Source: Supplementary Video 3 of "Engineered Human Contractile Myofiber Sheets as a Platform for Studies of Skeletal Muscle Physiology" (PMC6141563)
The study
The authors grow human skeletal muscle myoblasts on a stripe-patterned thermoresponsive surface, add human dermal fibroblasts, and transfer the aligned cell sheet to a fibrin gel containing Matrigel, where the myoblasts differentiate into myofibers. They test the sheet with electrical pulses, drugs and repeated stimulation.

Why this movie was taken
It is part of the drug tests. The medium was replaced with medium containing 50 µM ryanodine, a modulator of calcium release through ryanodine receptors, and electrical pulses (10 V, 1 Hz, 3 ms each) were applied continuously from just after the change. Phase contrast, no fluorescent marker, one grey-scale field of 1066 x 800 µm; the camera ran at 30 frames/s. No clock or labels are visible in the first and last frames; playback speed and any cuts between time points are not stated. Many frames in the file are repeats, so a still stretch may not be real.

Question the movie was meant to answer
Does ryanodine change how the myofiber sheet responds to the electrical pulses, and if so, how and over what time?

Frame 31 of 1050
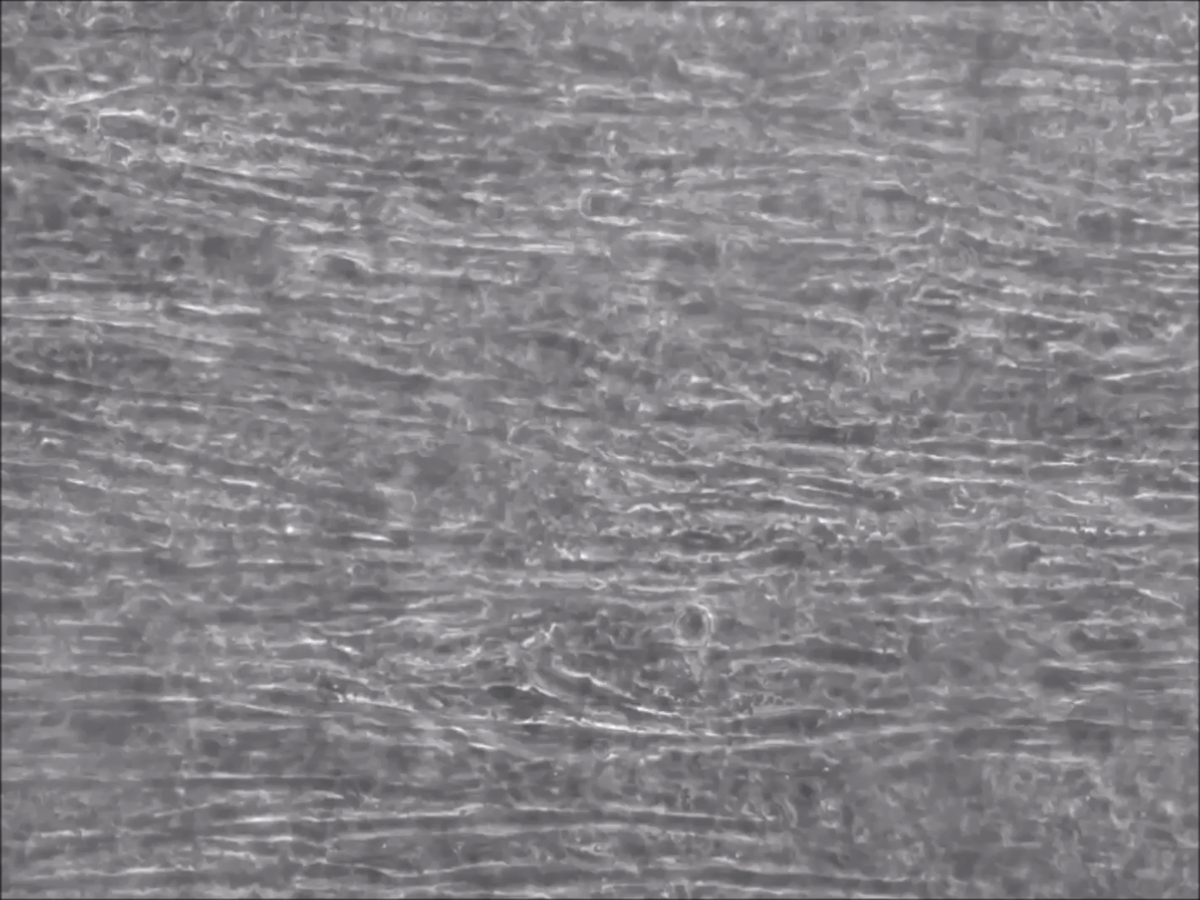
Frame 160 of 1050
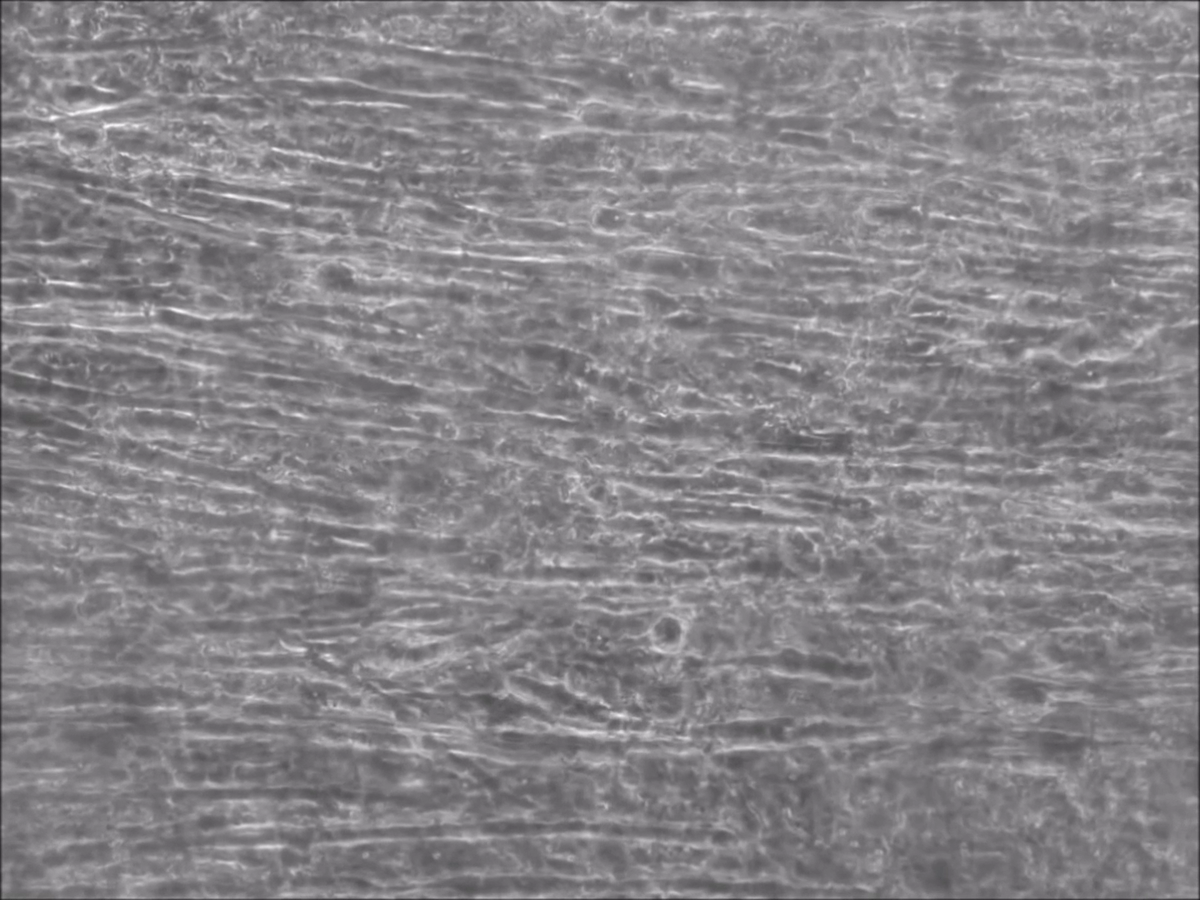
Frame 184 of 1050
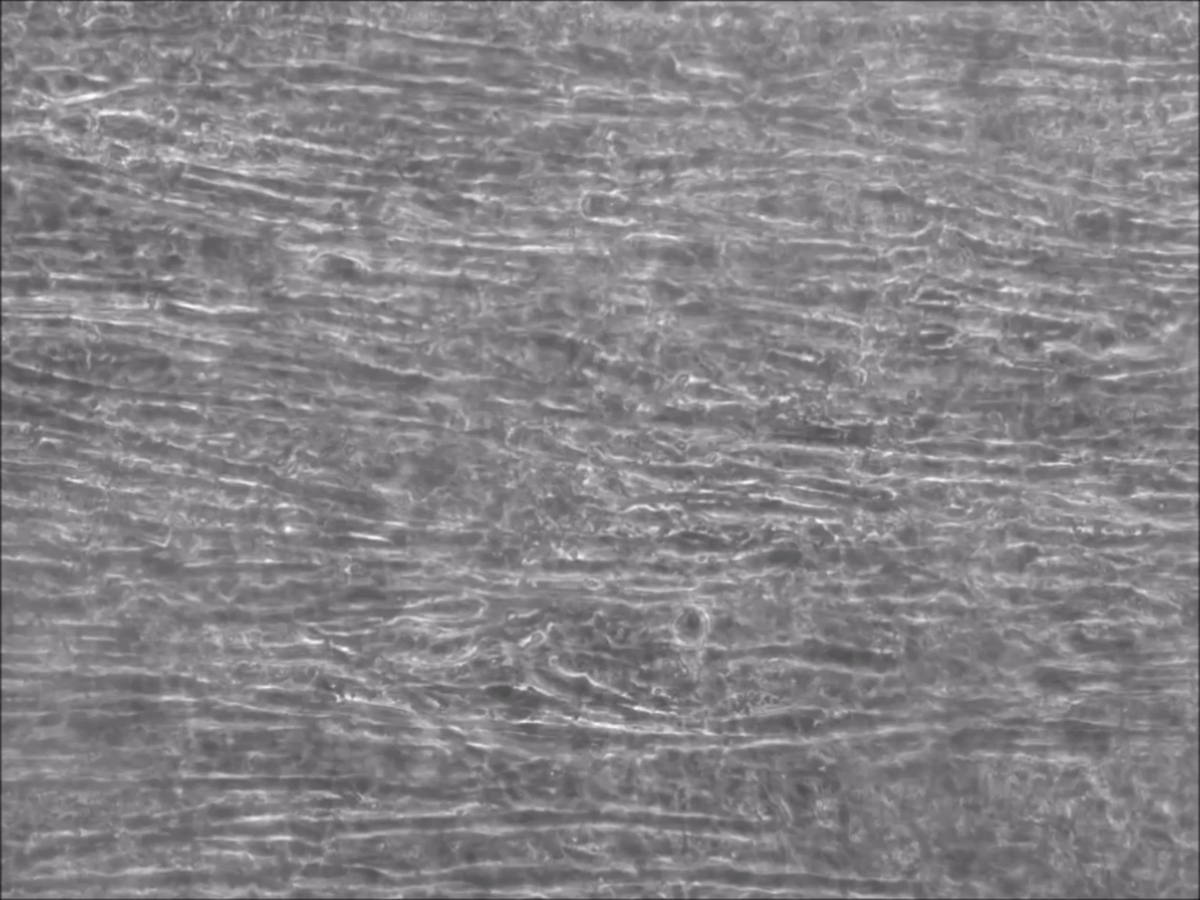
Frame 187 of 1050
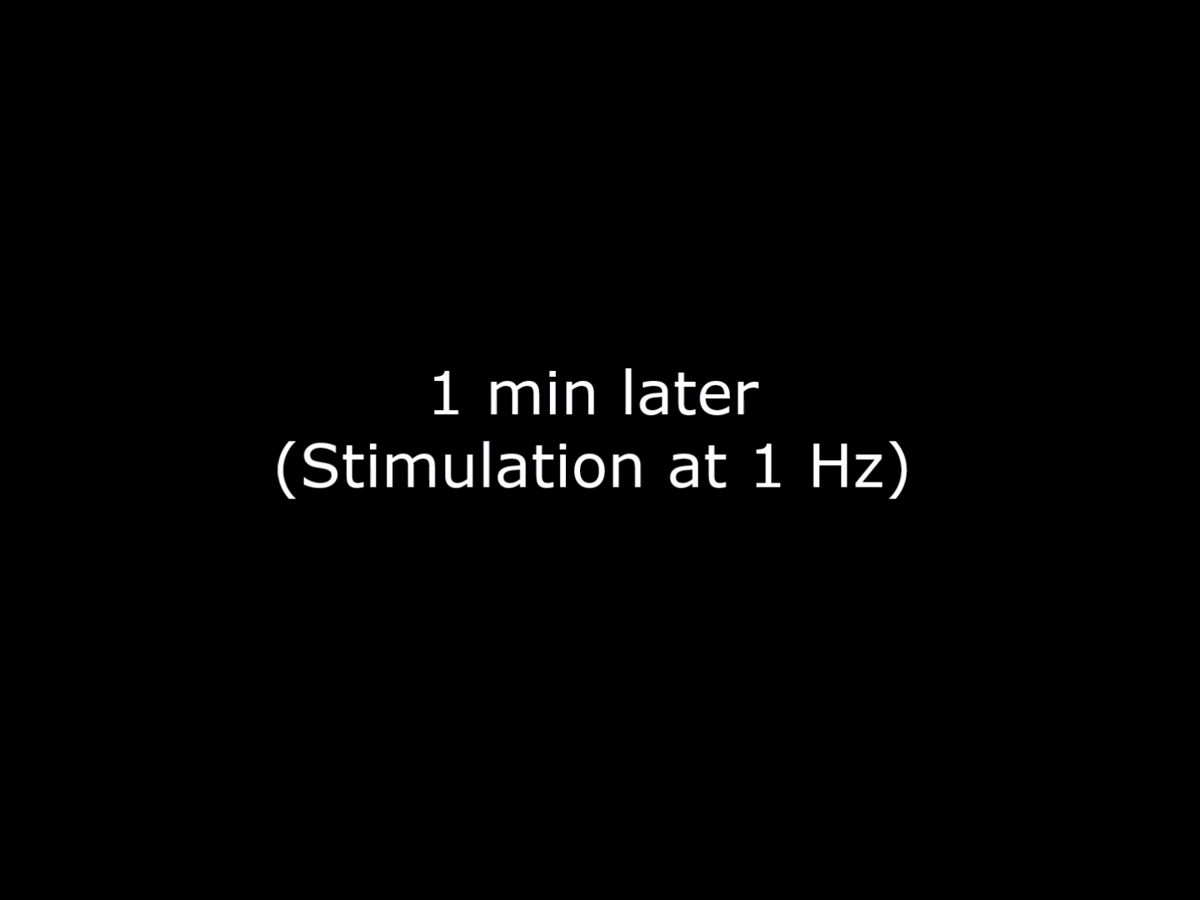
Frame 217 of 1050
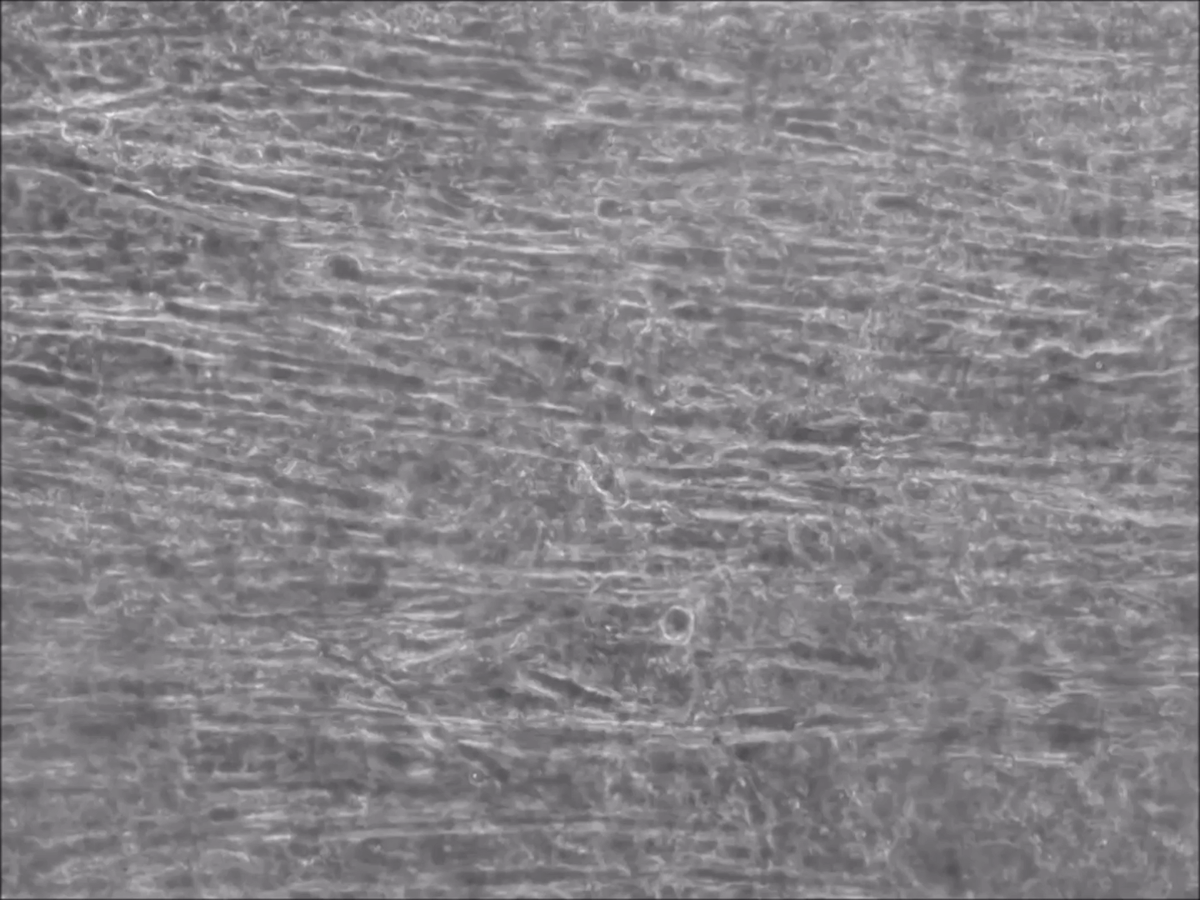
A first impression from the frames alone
Twitches fade in a graded way, about two- to threefold per minute, without a dropped beat. Seen: excursions are about 26, 12 to 13, 4.4, 2, 1 and 0.5 µm at 0 to 5 min, with nearly equal beats within the 1 and 2 min clips and a beat at every expected pulse. At 5 min the sheet looks still by eye but measurable pulse-locked motion remains. Inference: a continuous decline in releasable calcium or force per beat fits better than sudden failure of excitation. Staggered loss of individual fibers could give the same average curve, and short fibers have less room to move.

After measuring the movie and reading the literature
Twitches fade while muscle sheet locks short
In the one ryanodine-treated human muscle sheet shown, each triggered twitch gets steadily smaller over five minutes, as the paper already plots, while the sheet's resting length shortens in every later clip until it is shorter at rest than it was at the height of its first twitch.

No vehicle-only movie, calcium record or washout exists for this experiment, so cause and mechanism cannot be tested here; everything below is one sheet.

The observation holds. The rounded body moves about 26.7, 12.4, 4.2, 1.9, 1.0 and 0.6 um per beat at 0 to 5 min, with nearly equal beats in each clip and 28 of 28 expected beats present. Some 270 pulses were not filmed. The field fades together, and at 5 min about 2.6 % of the first motion remains in 2 of 2 beats. The last step is only 1.6-fold.

The fade is not new: Fig. 4 plots it for three doses. This movie falls faster than the 50 uM mean, and the text says motion completely stopped within 5 min, whereas a sub-micrometre twitch persists.

The reader's explanation, less calcium or force per beat, leaves out the baseline. Between successive clips the resting sheet shortens along its fibres in 5 of 5 intervals, reaching 1.4, 3.0, 3.8, 4.3 and 4.6 % at 1 to 5 min; the first twitch was 1.9 %. By 5 min it is shorter at rest than at the height of that twitch. Strain across the fibres is only about 0.4 %. The local displacement pattern resembles the twitch until 4 min but not afterwards. Creep is seen inside 5 of 5 later clips and not in the first. Relaxation slows: 17-26 % of the twitch remains 400 ms after the peak at 0 min, 34-56 % later.

I infer a progressive contracture under the fading twitches. Leaky ryanodine receptors would explain both, but that was not measured. Shortening reserve may also run out. Staggered loss of single fibres is disfavoured by proportional fading over 243 tiles, not excluded.

Evidence against me: within- and between-clip creep rates agree only roughly, and the drug-free controls are short and noisy. Video 2 gives -0.06 and +0.11 % over overlapping spans and Video 1 -0.04 % in 2 s, and drug-free twitches also fall 13-23 %. Slow creep from 1 Hz pacing or the medium change is therefore not ruled out. Twitch strain also differs greatly between sheets.

Ryanodine contracture of muscle is a known kind of response; a malignant hyperthermia review cites contracture tests with it. What remains new is its likely presence, unreported, in this preparation. Peak-to-trough displacement cannot tell a relaxed, silent sheet from one locked short. The test is to replot the baseline of all Fig. 4 recordings beside paced vehicle controls, with resting calcium imaged.

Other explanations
1. Falling releasable calcium or force per beat alone, ending relaxed (the reader's reading): fits the fade but predicts an unchanged resting length; rest shortened in 5 of 5 intervals. May still be a component. About 12 % alone.
2. Sudden failure of excitation: 28 of 28 sampled beats present. About 2 % for the sampled times; unfilmed pulses unknown.
3. Staggered all-or-none loss of fibres: near-proportional fade over 243 tiles is against large silent patches. Mechanical coupling smooths tiles, and single-fibre imaging was not possible, so it stays open at fibre scale. About 10-15 %.
4. Occlusion: twitches look small because the sheet is already short, with calcium transients better preserved than displacement. Half the twitch is lost at 1 min when rest is only -1.4 %, so it is not the whole story. About 30 % as a contributor. Untested.
5. Pacing without drug (fatigue contracture), or the medium change (temperature, gel shrinkage): not excluded, because no vehicle movie exists and controls last about 10 s or less. Isotropic shrinkage or magnification is disfavoured by -4.6 % along against -0.4 % across, although in Video 2 the drug-free twitch itself compresses both ways (-1.7 to -2.1 and about -1.2 %), so the direction test is specific to this sheet. Dose dependence in Fig. 4 supports a drug effect on the fade, not on the baseline. About 20 % for the resting shortening.
6. Stage drift or focus: translation is removed by the fit, but focus and appearance do change between 0 and 1 min. About 3-5 %.
7. Passive pulse artefact at 5 min: unlikely, as it has the twitch pattern (r 0.70) and slow half relaxation (400-467 ms), but only 2 beats.

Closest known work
Nearest for the fade: PMC6141563 (source, opened) plots the same fade with dose dependence in Fig. 4. Left as new: only the resting shortening, slower relaxation and residual 5 min beats, in one sheet.
Nearest opened for the contracture: PMC4524368 (MH review, opened by keyword). Its reference list names Bendahan 2004, in vitro contracture tests with ryanodine in malignant hyperthermia; the cited article was not read. Same: contracture to ryanodine as a known kind of response. Differs: muscle contracture test, not a paced engineered sheet.
PMC7204063 (opened by keyword): lists Brinkmeier 1999, ryanodine-induced calcium release in myotubes; a title in a table, calcium rather than shortening.
PMC1175794 (opened by keyword): SERCA block raises caffeine and halothane contractures in human muscle bundles; different drugs.
PMC8550231 (listing only, not opened): genetic RyR1 leak redistributes calcium.
Open papers only; older ryanodine contracture physiology is established knowledge here and was not read.

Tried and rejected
Frame difference alone: shows beats but no direction or baseline. Direct matching of 0 min rest to later rests: scores 0.55-0.67 and search range clips late shifts, so strain was chained through the clip 0 peak and adjacent clips; at 1 min direct and chained agree (-1.40, -1.36 %). Small search windows lost lock on 100 um drug-free twitches, widened; the tetanus could not be matched (5 of 154 tiles), so no tetanic strain and the 2.4-twitch comparison rests on Fig. 2B by eye. First creep run crashed, redone; an earlier one-beat value for clip 1 was -0.07 % against -0.039 % for another beat.
Against my reading: local pattern match lost at 4-5 min; within- and between-clip creep rates agree only roughly; Video 1 creep of -0.04 % in 2 s without drug; Video 2 overlapping spans give -0.06 and +0.11 %, so control noise is about 0.1 %, larger than most within-clip creep; drug-free amplitudes also fall 13-23 %; Video 1 twitches are nearly pure translation (strain -0.2 to -0.4 % along, +0.4 % across), so twitch strain depends on where the field lies and 2.4 twitches may not transfer to other sheets.
Body y excursion hardly fell at 1 min (7.6 to 7.9 um) while x fell 26.7 to 11.0, so displacement is not force.

